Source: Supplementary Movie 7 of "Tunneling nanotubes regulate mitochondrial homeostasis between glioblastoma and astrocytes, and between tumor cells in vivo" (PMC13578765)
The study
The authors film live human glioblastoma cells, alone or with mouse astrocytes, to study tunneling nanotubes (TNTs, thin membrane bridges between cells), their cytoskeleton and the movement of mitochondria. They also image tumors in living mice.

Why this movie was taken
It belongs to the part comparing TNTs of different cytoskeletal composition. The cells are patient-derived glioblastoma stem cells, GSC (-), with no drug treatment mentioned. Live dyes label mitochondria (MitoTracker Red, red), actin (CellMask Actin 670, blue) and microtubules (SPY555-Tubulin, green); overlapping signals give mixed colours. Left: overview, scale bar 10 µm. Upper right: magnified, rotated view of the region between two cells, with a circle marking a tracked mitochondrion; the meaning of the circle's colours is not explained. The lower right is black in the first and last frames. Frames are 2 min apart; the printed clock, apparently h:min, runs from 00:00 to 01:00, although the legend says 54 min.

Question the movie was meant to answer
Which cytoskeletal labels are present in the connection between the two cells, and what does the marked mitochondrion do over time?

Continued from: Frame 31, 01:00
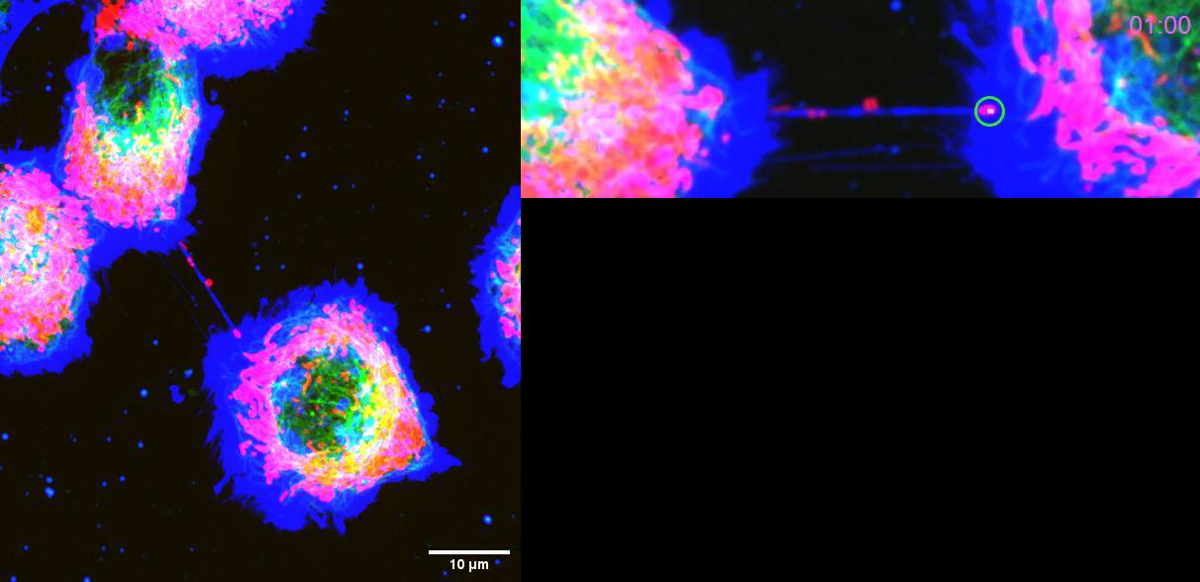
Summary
Two glioblastoma stem cells share thin, CellMask Actin-labelled bridges, and the upper cell passes small mitochondria along one of them toward the lower cell. A mitochondrion already mid-bridge at 00:00 reaches the receiver's actin-rich edge by 00:10, lies inside it by 00:16, touches outlying mitochondria from 00:20 and cannot be told from them by about 00:26; fusion is not shown. The upper cell sends out a second by 00:20, then a third and several smaller ones, all averaging only 6–10 nm/s at first. The second and third keep a spacing of 6–7 µm to 00:38, and a mitochondrion-free swelling travels ahead of them (00:22–00:30), suggesting shared transport, but traffic slows to 2–3 nm/s by 00:46. The second enters the receiver's margin by 00:54 and almost stops; by 01:00 the third is nearly still and the smaller ones have slid back. The driver is unresolved: actin or membrane flow, bridge stretching and myosins all remain possible. The receiver's edge advances until 00:06 and then mostly draws back, but cannot account for the whole transfer.

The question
The movie answers partly. The connection is CellMask Actin-positive throughout (00:00, 00:22, 01:00), with no evident SPY555-Tubulin even where filaments reach the donor's margin (00:38). Any signal in that channel on the bridge is no stronger than on tubulin-free debris. Early on, filaments in the receiver's margin are several times brighter than that; by 00:46–01:00 they have dimmed strongly, so a single microtubule could be missed late.

The movement is clearer. The first marked mitochondrion crosses from mid-bridge into the receiver (00:00–00:16); its origin was not seen. The second, marked later, leaves the upper cell (00:18–00:20), crosses and enters the receiver's margin (by 00:54), then nearly stalls. This shows slow, mainly one-way transport, but not its motor or fusion with the receiver's network. Slowness does not identify the motor: in this study's movie of a microtubule-based TNT a mitochondrion averages only about 15 nm/s, and microtubule-dependent nanotubes elsewhere give 18–28 nm/s (PMC5833423, PMC11011538).

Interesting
1. Mitochondria first travel at matched pace, then diverge, and the rear ones slide back (00:30–01:00). A stretchable carrier, opposing actin flows or separate myosins could explain this. The motion is clear; the mechanism is not. Photobleached marks on bridge actin and membrane, filmed every few seconds with and without myosin inhibition, would separate them.

2. The donor loads only one bridge visibly. In the neighbour, a CellMask-positive swelling withdraws toward the donor (00:32–00:40), and a swelling then runs toward the receiver (00:42–00:46), while the loaded bridge dims behind the second mitochondrion (by 00:32) and strengthens again as more cargo enters (00:32–00:48). Strands in one bundle may thus retract or carry material independently. The movements are fairly clear; whether cargo thickens a bridge or thicker bridges admit cargo is not, and the neighbour's late fading is shared by substrate debris. Correlative electron microscopy would compare diameters, filaments and open-endedness.

3. The third mitochondrion rounds up and enlarges as traffic stalls (00:56–01:00), after a faint companion joins its outline (00:52–00:54). It may be swelling or may have absorbed the companion. It sits beside the actin strand, but so did moving mitochondria earlier, so blocked passage is only a guess. Simultaneous-channel imaging with a membrane marker and a potential-sensitive dye would test this.

